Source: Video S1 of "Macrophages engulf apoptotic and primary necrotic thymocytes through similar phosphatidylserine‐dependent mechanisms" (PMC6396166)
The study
The authors feed apoptotic and necrotic mouse thymocytes to bone marrow-derived macrophages (BMDMs) in vitro and compare how the two kinds of dead cell are taken up, using flow cytometry, inhibitors, electron microscopy and live imaging.

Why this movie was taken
To watch live macrophages given both targets together, at 5 target cells per macrophage, added immediately before imaging. Macrophage nuclei are blue (Hoechst 33342, a DNA dye, so blue in other cells cannot be excluded); apoptotic thymocytes (24 h without serum) are green (CFDA-SE); necrotic thymocytes are red (Cell Tracker deep red). Necrosis was induced by heat (55 °C, 20 min) or 1 mM H2O2 (24 h); which was used here is not stated. Single panel, with colours over what looks like a transmitted-light image; laser scanning cytometry on an inverted microscope, 37 °C, 5% CO2. The arrows mark macrophages chosen by the authors. Frame interval, duration and scale are not given.

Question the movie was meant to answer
How do individual macrophages interact with apoptotic and necrotic cells offered together, and which targets, if any, do they take up, and where on the cell?

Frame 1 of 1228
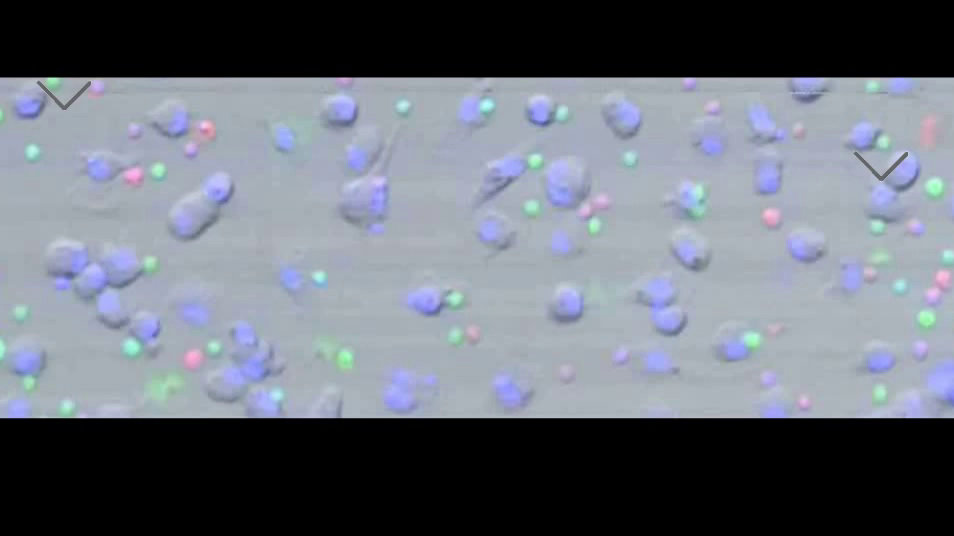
Bone marrow-derived macrophages are phagocytes that clear dying cells, and here they meet two kinds of corpse at once. In other systems, apoptotic cells keep their membrane largely intact but expose phosphatidylserine, which macrophages bind directly through receptors such as TIM-4, or through bridging proteins to MerTK and integrins. Actin then drives membrane around the corpse, which is sealed into a phagosome and digested. Necrotic cells have ruptured membranes, so they expose inner-leaflet phosphatidylserine and intracellular contents, and may be handled through partly different receptors or modes of engulfment. Offering both together asks whether one macrophage takes either or both, and through which part of its surface.

The encounter is just beginning. The macrophages, with large Hoechst-stained nuclei, are mostly rounded, while a few are elongated or extend a thin process. The much smaller CFDA-SE-labelled apoptotic and Deep Red-labelled necrotic thymocytes mostly lie free between them. Several already touch a macrophage edge, and the large central macrophage has both types close by, but a single frame cannot separate contact or overlap from engulfment. Some targets have a mixed hue, probably because Hoechst also stains their DNA, so nuclear stain alone does not identify a macrophage.

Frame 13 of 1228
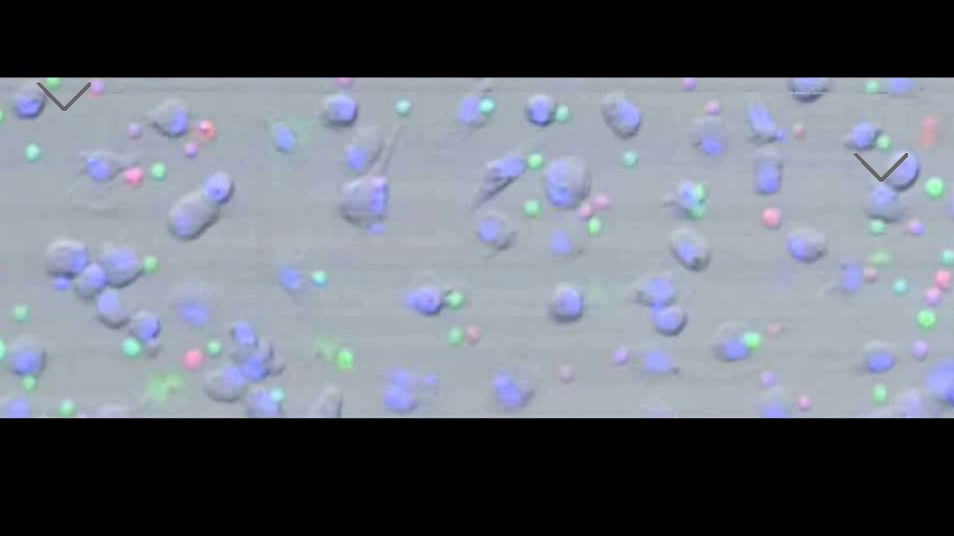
The macrophages and their targets have not visibly changed. No macrophage has extended a new process, rounded further or shifted its nucleus, and no apoptotic or necrotic thymocyte has moved toward, joined or entered one. Even free thymocytes, which would be expected to drift a little, hold exactly the same places, so this stretch probably repeats a single acquired image. The stillness therefore cannot show that the macrophages are inactive or that the contacts are stable.

It does fix the starting state of the arrowed macrophage near the right side. One CFDA-SE-labelled apoptotic cell sits against its edge, on the side away from its rounded neighbour, and a Deep Red-labelled necrotic cell, apparently also Hoechst-positive, lies a short distance off. If that apoptotic cell is bound, receptor engagement could already be under way, but no cup or engulfment is visible.

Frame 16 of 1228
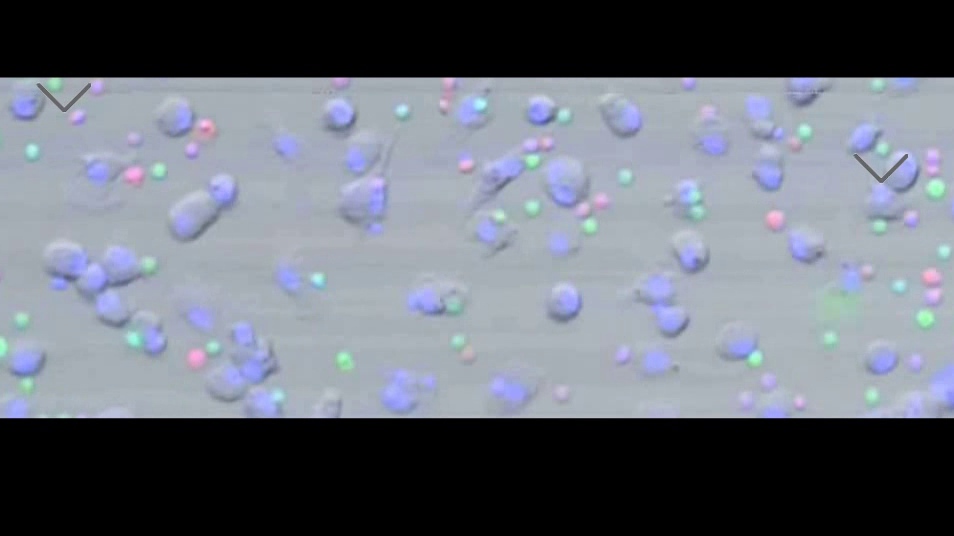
The macrophages are now visibly active, remodelling their edges and shifting their contents while more dead thymocytes reach their level, probably by settling. New targets, many of them Deep Red-labelled, appear beside the elongated central macrophage and near the right-hand arrowed cell. Many neighbours hold nearly the same places, so the arrivals are not just a shift of the whole field.

The clearest response is in the lower central macrophage that had an apoptotic cell at its side. Its outline has broadened and ruffled, and its margin now seems to surround or overlie the dimmer CFDA-SE-labelled target. This could be an actin-driven phagocytic cup, but membrane passing above or below the target would look similar, so uptake is unproven. In the left-hand cluster, the lowest macrophage has moved its nucleus to the far end of its body, with an apoptotic cell still alongside. The right-hand arrowed macrophage keeps its apoptotic neighbour, and the necrotic cell is slightly closer; neither is clearly inside.

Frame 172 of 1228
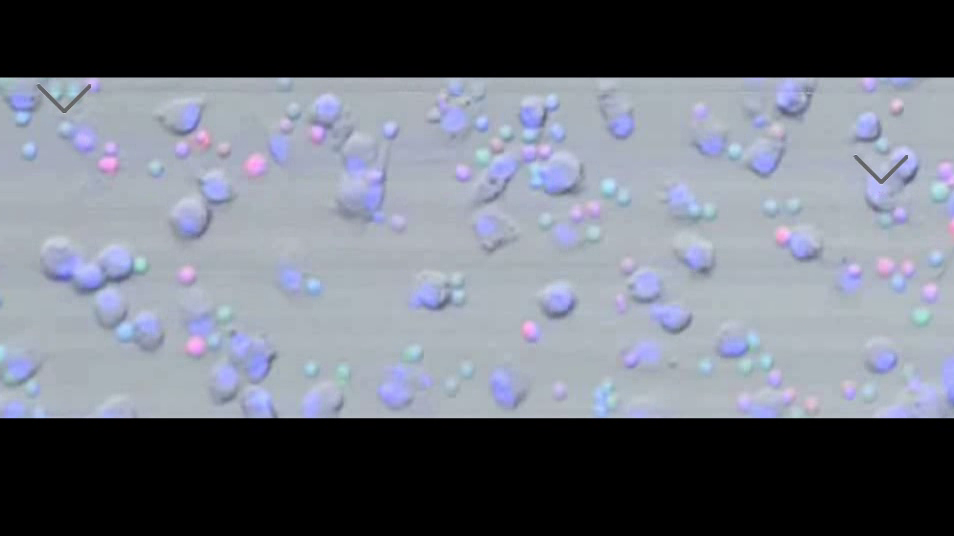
The macrophages have begun probable uptake of both kinds of corpse. In the left-hand cluster, the right-hand macrophage spreads a tip over the apoptotic cell at its side. The target's dimmed CFDA-SE signal lies inside that tip from about frame 43 to 79, then is lost. A second, brighter apoptotic cell is already outside by frame 55, so the first was not simply released. The macrophage rounds up, then reaches the second cell with the same side.

The left-hand arrowed macrophage shifts toward a Deep Red-labelled necrotic cell, touches it at about frame 115, and has it at the centre of its Hoechst outline by 163. This fits engulfment of a necrotic cell, although a target lying on top would look similar. An apoptotic cell now rests against its edge.

Binding alone does not guarantee rapid uptake: a necrotic cell toward the right has stayed outside its macrophage for most of this interval, and the lower central macrophage has two apoptotic cells outside its edge, so the suggested cup there is doubtful.

CFDA-SE signal weakens relative to Hoechst even in free thymocytes, so fading alone cannot report digestion.

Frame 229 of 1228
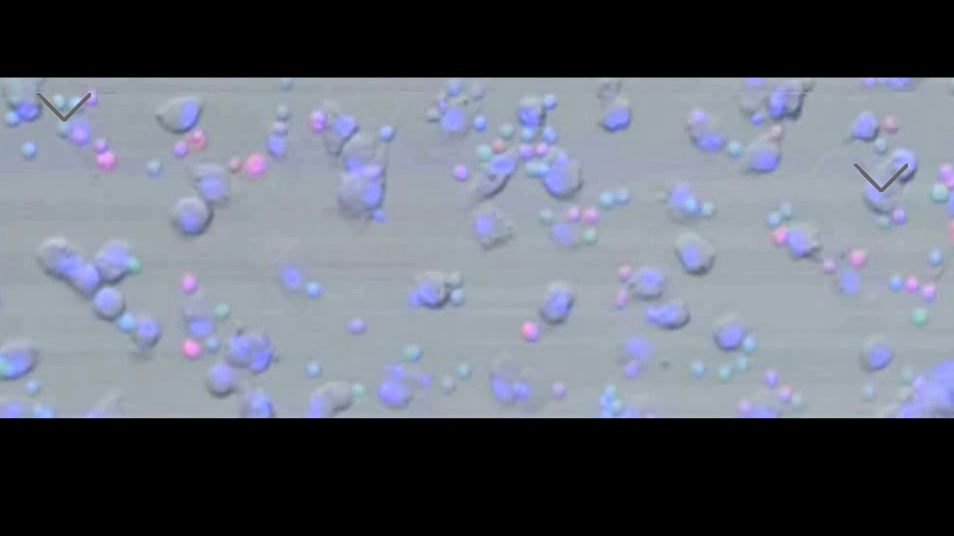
The macrophages seem able to move necrotic targets as well as hold them. Toward the right, one Deep Red-labelled cell leaves a small group of thymocytes and travels steadily to a flat, spread macrophage, while its former neighbours barely move or shift slightly the other way. Bulk flow fits this poorly. A thin adherent process or lamella, retracted by actin and myosin, is the likelier cause, though no link is clearly resolved.

A second, necrotic-looking target slides off that macrophage's nuclear region toward a neighbouring macrophage, which has a faint thin process pointing at it, so the two cells may be competing for it. The neighbour's own necrotic cell remains outside, still bound. By contrast, a target near the large central cell drifts steadily away, as expected of one that was never firmly held.

In the left-hand cluster, the right-hand macrophage spreads onto its second apoptotic cell, renewing the earlier protrusive behaviour. The target is still visible, so this shows engagement, not completed uptake.

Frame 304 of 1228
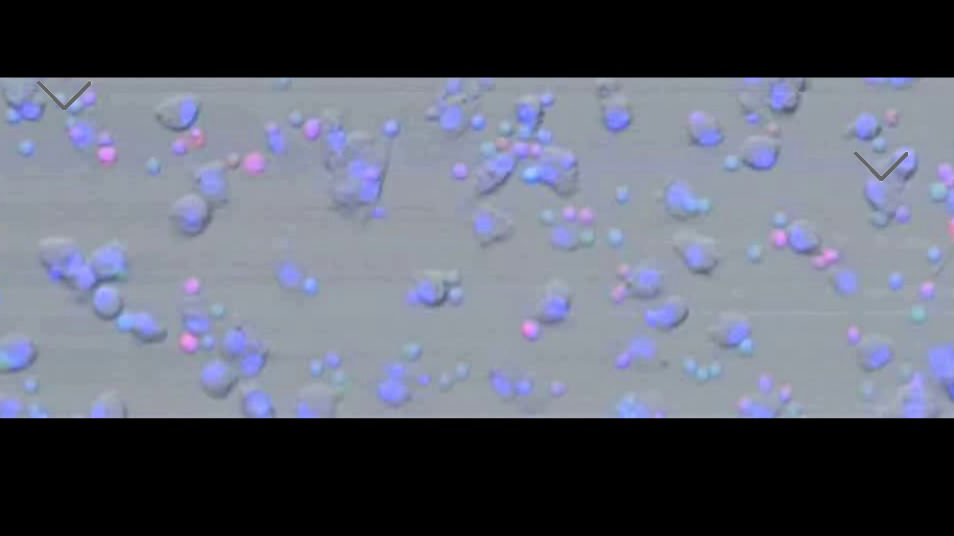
The macrophages continue to gather necrotic targets, probably by pulling them along thin processes. Toward the right, the brighter necrotic cell that had reached the flat macrophage leaves its nuclear region and joins the smaller Deep Red-labelled cell that had slid ahead toward the neighbour's thin process. The pair looks gathered beside the neighbour but not internalised, and the necrotic cell held on its opposite side still remains outside.

In the left-hand arrowed macrophage, the Deep Red-labelled body moves from one side of the Hoechst outline to the other and settles against its far margin without leaving the cell. Repositioning within the outline supports an internalised necrotic corpse, though a body sliding over the surface remains possible.

A third necrotic cell leaves its group and travels several cell diameters to the edge of a rounded macrophage below, while its former neighbours stay almost fixed. No tether is visible and its path heads beside the macrophage, so loose drift remains possible.

In the left-hand cluster, the right-hand macrophage overlaps its second apoptotic cell more fully, consistent with advancing engulfment, although overlying membrane would look the same.

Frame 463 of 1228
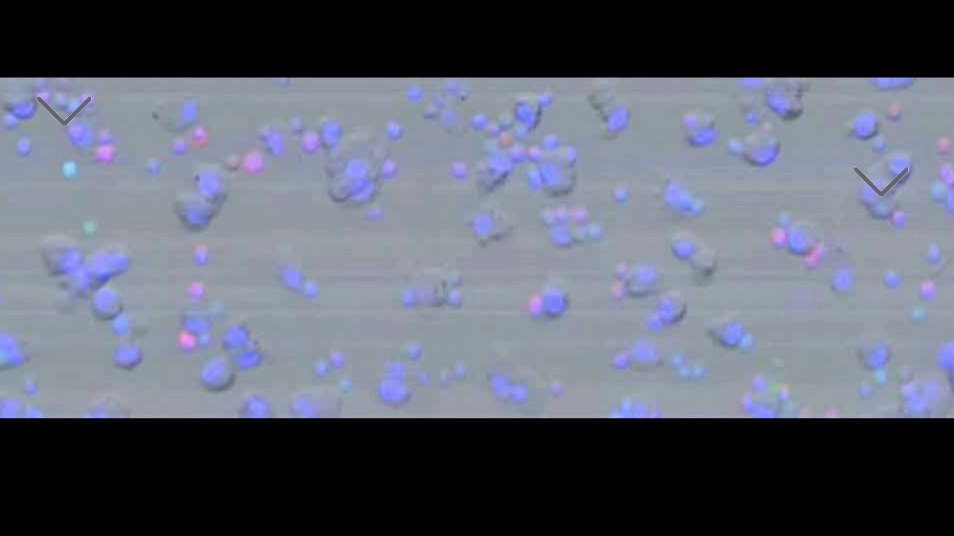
Two macrophages now appear to take in apoptotic targets, while another loses its integrity. In the left-hand cluster, the right-hand macrophage's second target moves from the edge into the cell's outline at about frames 307-355, at the side that received the first, and its CFDA-SE signal is then lost with no body seen leaving. The right-hand arrowed macrophage brings its apoptotic cell in from the lower edge: from about frame 320 to 430 the target shifts toward the nucleus and the cell margin passes outside it, while it still carries CFDA-SE signal. A necrotic cell stays bound beside the same spot. Both cases fit engulfment, though overlying membrane cannot be excluded.

By contrast, the lower central macrophage rapidly loses its dark outline and most of its nuclear Hoechst signal after about frame 403, while adjoining targets remain sharp. This suggests lysis or death rather than a focus change.

Contacts are also lost or tightened: the lowest macrophage of the left-hand cluster swings around an apoptotic cell and pulls away, whereas the necrotic pair is pressed against its macrophage toward the right. The third necrotic cell slides past the rounded macrophage and away, so drift explains it better than pulling. Newly arrived apoptotic cells are brightly CFDA-SE-positive, supporting gradual signal loss in those imaged longer.

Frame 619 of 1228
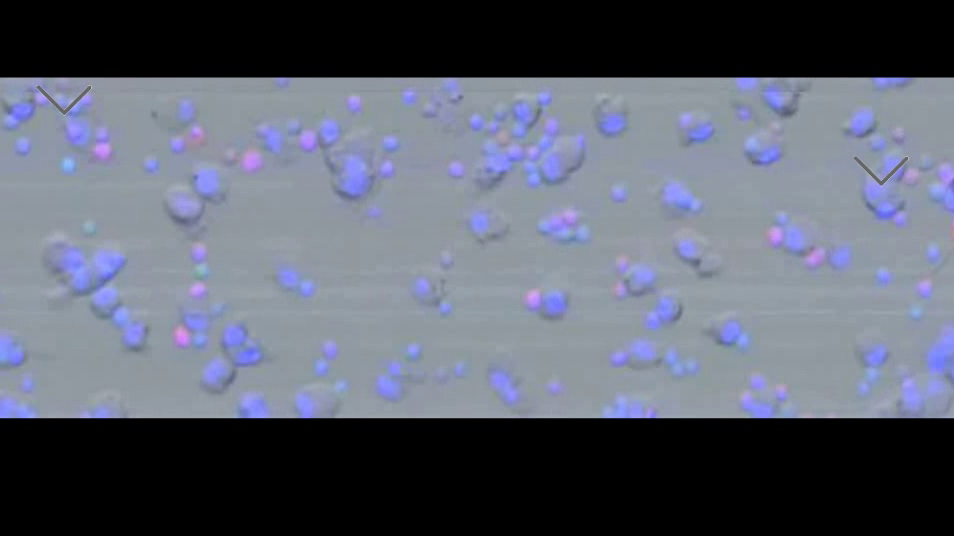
The apoptotic target of the right-hand arrowed macrophage now behaves like an ingested corpse. It stays inside the lower margin, separate from the macrophage nucleus, and loses its remaining distinct CFDA-SE signal by about frame 490, while a free apoptotic cell nearby keeps more of its own. Its Hoechst signal then becomes brighter than the macrophage nucleus, perhaps through continued dye entry, chromatin compaction or overlap. The Deep Red-labelled necrotic cell touching the same part of the margin stays outside.

The flat, spread macrophage below it migrates to the necrotic pair held by its neighbour. Its nucleus advances quickly at first and then stops beside the pair, consistent with actin-driven crawling; the pair hardly moves and remains visible.

Right of centre, a loose mixed group of thymocytes draws into a tight clump, mostly around frames 511-547. A flat macrophage's nucleus already lay among them, so this cell is probably pulling the targets over itself, but no ingestion can be resolved.

In the left-hand cluster, the lowest macrophage soon returns to its apoptotic cell, so its earlier withdrawal was temporary.

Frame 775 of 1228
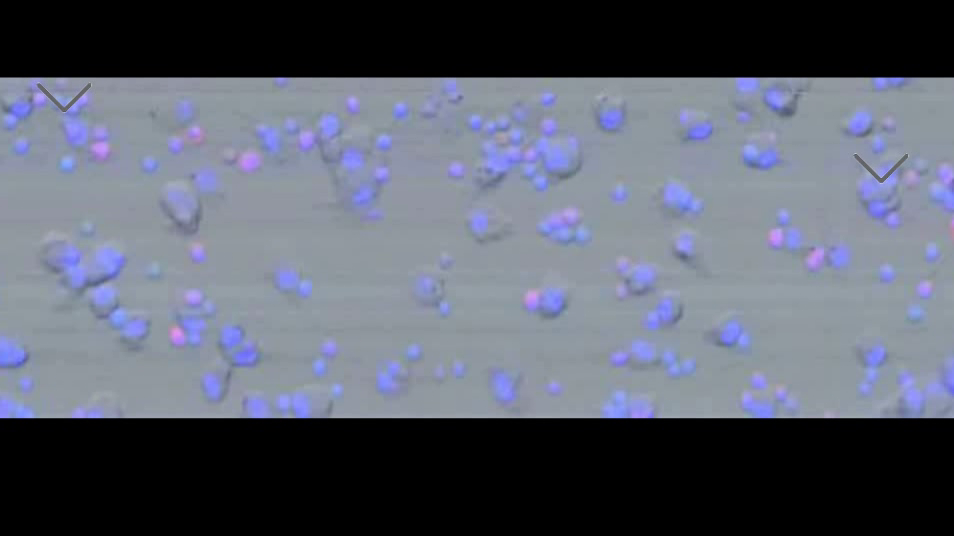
The macrophages crawl and reshape with no clear new uptake, and more of them lose their integrity. At the top of the upper-centre thymocyte cluster, one macrophage's outline fades and its nuclear Hoechst signal falls by about half, while touching targets remain sharp. Toward the right, the macrophage holding necrotic cells on both sides loses its rounded outline by about frame 643, leaving its nucleus beside the first necrotic cell and the pair between it and the crawling macrophage. Death or extreme flattening could explain these changes, so continued contact here need not mean active holding.

Left of centre, two macrophages whose nuclei had been stacked slide apart at about frames 655-703. They were separate at the start, so the second body is a neighbouring macrophage rather than an ingested target. The lower one extends toward a thymocyte, consistent with actin-driven crawling. Right of centre, a broad macrophage thins to a small body with a narrow tail. Near the lower left, two macrophages part but stay joined by a strand, showing that these cells can form thin processes.

The apoptotic cell between two necrotic cells leaves quickly, then slows short of the left-hand cluster; without a visible tether, pulling and drift both remain possible. The lower necrotic cell shifts onto the macrophage beneath.

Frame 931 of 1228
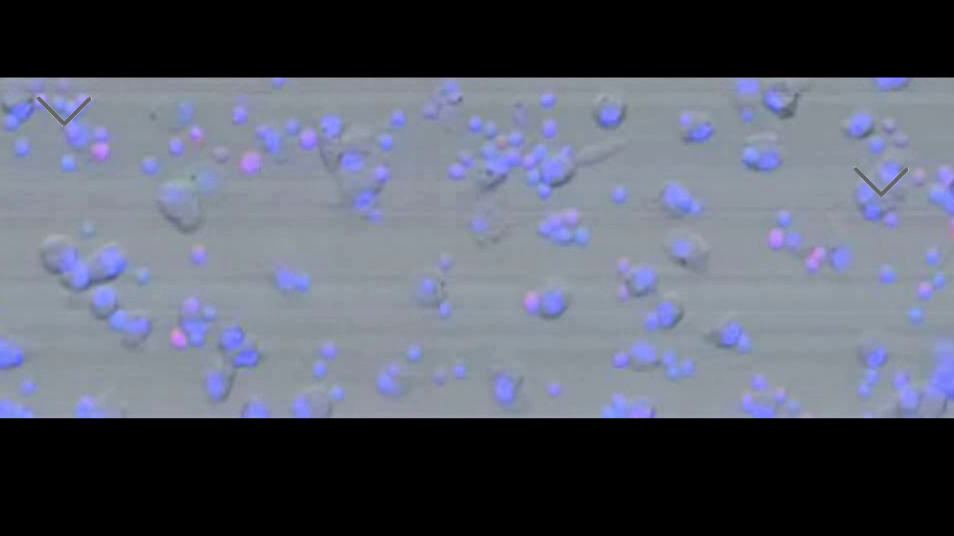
The macrophages keep switching between compact and spread shapes, probably through cycles of actin-driven protrusion and myosin contraction, while most targets stay where they are. Near the upper-centre thymocyte cluster, a large macrophage stays rounded for about half the interval, then a long, flat process appears quickly on the side away from most of the targets. This looks more like exploration or the start of crawling than capture. Right of centre, the macrophage that had thinned to a tailed body spreads again, so its contraction was reversible.

Other macrophages are failing. The flat cell below the upper-centre cluster and the upper of two touching macrophages toward the left steadily lose nuclear Hoechst signal, while nearby nuclei stay bright. Toward the right, the nucleus of the macrophage that lost its outline shrinks beside its necrotic cell. These changes suggest dying cells, although their cause is not reported.

A small macrophage left of centre now sits tight against a neighbouring thymocyte, suggesting firmer adhesion but not engulfment. The apoptotic cell near the left-hand cluster creeps closer but still stops short. The necrotic cell at the right-hand arrowed macrophage's margin stays outside, beside the body already within it.

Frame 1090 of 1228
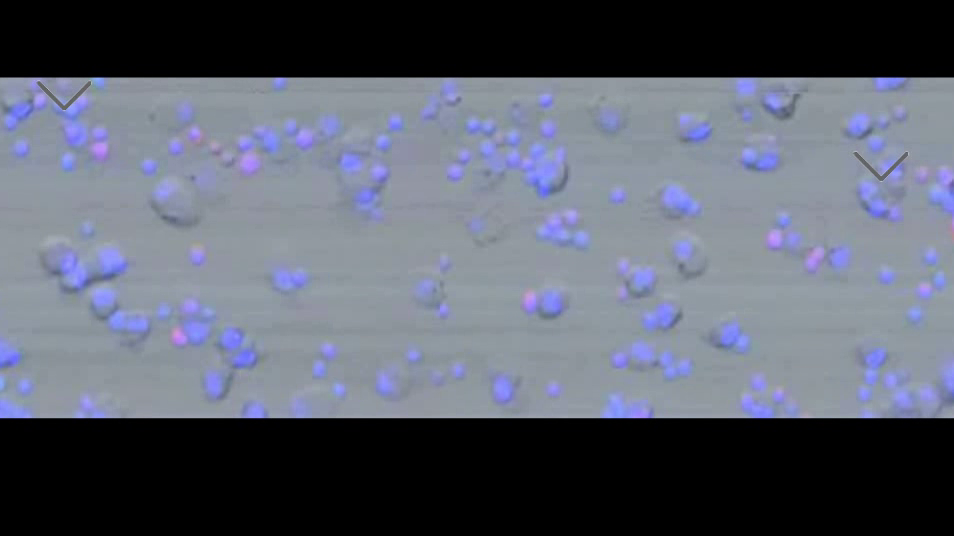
The macrophages continue to explore and then pull back, with no clear new uptake. At the upper-centre thymocyte cluster, the long process first swings toward a neighbouring rounded macrophage, then thins and is gone by mid-interval, and its owner rounds up again with targets still crowded against it. That supports temporary probing, probably ended by myosin-driven retraction, rather than crawling or capture. The neighbour stays compact until about frame 1075, then abruptly loses both its sharp outline and much of its nuclear Hoechst signal, while adjacent cells stay in focus. Loss of both suggests lysis more than simple flattening. The upper macrophage left of centre also starts to dim.

In the right-hand arrowed macrophage, a crescent forms along the lower left margin, but it is made of two bodies: the paler nucleus and, below it, the brighter Hoechst-positive corpse taken in earlier. It therefore reports a retained corpse rather than a nucleus pushed aside by a vacuole. Its necrotic neighbour remains at the edge.

The apoptotic cell that had crept toward the left-hand cluster reverses, moving to the macrophage group it had left, so steady pulling by the cluster is unlikely. The necrotic pair remains distinct and outside.

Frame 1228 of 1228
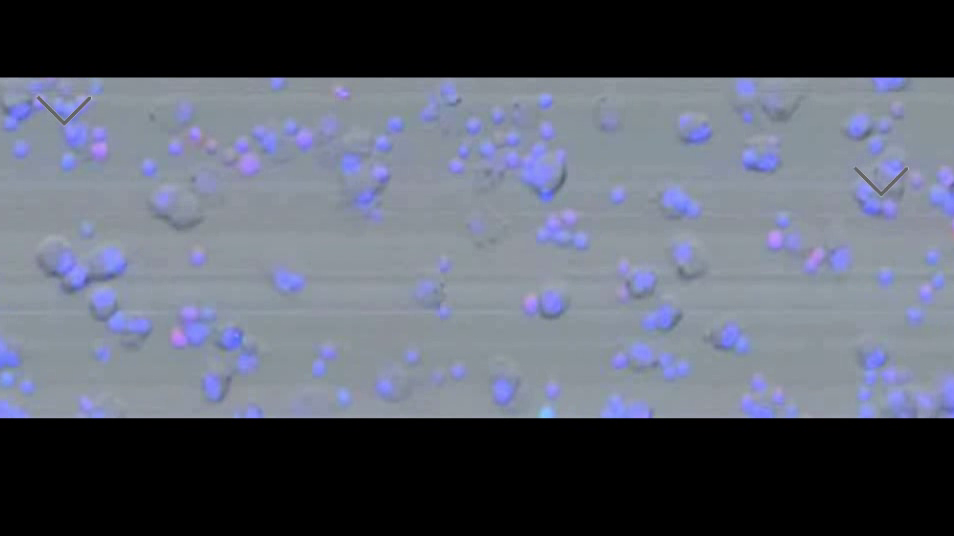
The surviving macrophages end the movie largely holding what they have bound or taken in. In the right-hand arrowed macrophage, the ingested apoptotic body stays beside the nucleus, and the Deep Red-labelled necrotic cell is drawn inward by roughly half a thymocyte diameter until it lies flush with that body. This could be the start of necrotic uptake where the apoptotic cell entered, but closure is not resolved. The left-hand arrowed macrophage still shows no release of its necrotic target, whose Deep Red signal has become hard to distinguish. The necrotic pair toward the right stays distinct and outside.

At the upper-centre cluster, the rounded macrophage's nucleus and adjoining targets merge into a smoother Hoechst-positive mass while one body protrudes below, consistent with tighter engagement or partial engulfment, or overlap. The large macrophage toward the left becomes two-lobed late, probably from continued reshaping.

Loss of macrophages continues: near the upper right, one abruptly loses its nuclear signal and contrast between about frames 1183 and 1207, and the upper cell left of centre keeps fading. Death is likely, but no viability marker reports it.

A brightly CFDA-SE-labelled apoptotic cell appears late and reaches the edge of view uncaught, so proximity alone does not ensure capture.

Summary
Macrophages clear corpses by binding them, wrapping them in actin-driven membrane and sealing them into phagosomes. Frame intervals are unknown, so times are frame numbers; each acquired image is held for about 12 frames. Early on, more thymocytes reached the macrophages' level, probably by settling, and the macrophages probed them with mobile edges. From about 172 to 304, a necrotic cell passed from one macrophage to another's side and joined a second, forming a pair that remained distinct to the end.

Three apoptotic targets and one necrotic target gave the best evidence for uptake. One left-hand cluster macrophage took two apoptotic cells in turn (about 31–91 and 235–355). The left-hand arrowed macrophage took a necrotic cell by about 163, and the right-hand arrowed macrophage an apoptotic cell at about 320–430. Other contacts failed, loosened or reversed. Later, macrophages crawled and reshaped with little new uptake, and several lost their outlines, nuclear Hoechst signal or both. CFDA-SE signal faded even in free thymocytes, so late target identity depends on tracking.

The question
The macrophages probably ingest both corpse types, and single macrophages can contact both. The left-hand arrowed cell has a necrotic target moving within its outline after 163 and an apoptotic cell held at its edge. The right-hand arrowed cell takes an apoptotic target through its lower margin, with a necrotic cell bound beside the same spot and drawn flush with the ingested body by 1228. Targets enter at the margin or a spreading tip, and the left-hand cluster macrophage uses the same side twice. Many necrotic cells nevertheless stay bound outside, including the pair held from 304. Overlap, dye loss and the single focal view prevent proof of internalisation, and a few tracked cells cannot establish a preference.

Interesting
1. One part of a macrophage's surface may serve repeated uptake: the same side of the left-hand cluster macrophage takes two apoptotic cells, and the right-hand arrowed cell holds a necrotic cell where an apoptotic one entered. The caption of the study's confocal movie describes an apoptotic then a necrotic cell taken up at one site. Confidence is moderate for apoptotic reuse and low for sequential mixed uptake here. Membrane-labelled macrophages and confocal stacks would test it.

2. Some thymocytes move or gather while neighbours stay put (199–304; the clump over a flat macrophage's nucleus, 511–547). Thin processes may pull them, extending capture range. Confidence is low to moderate: tethers are mostly unresolved, and one suspected case proved to be drift. Fast 3D imaging and actin or myosin inhibitors would test this.

3. About eight macrophages lose their outlines, nuclear Hoechst signal or both, from the lower central cell (403–523) to one near the upper right (1183–1207), while nearby nuclei stay bright and adjoining targets sharp. Confidence is moderate to high for the change and moderate for death; the cause is unknown. A viability dye and target-free or low-light controls would separate corpse load from phototoxicity.

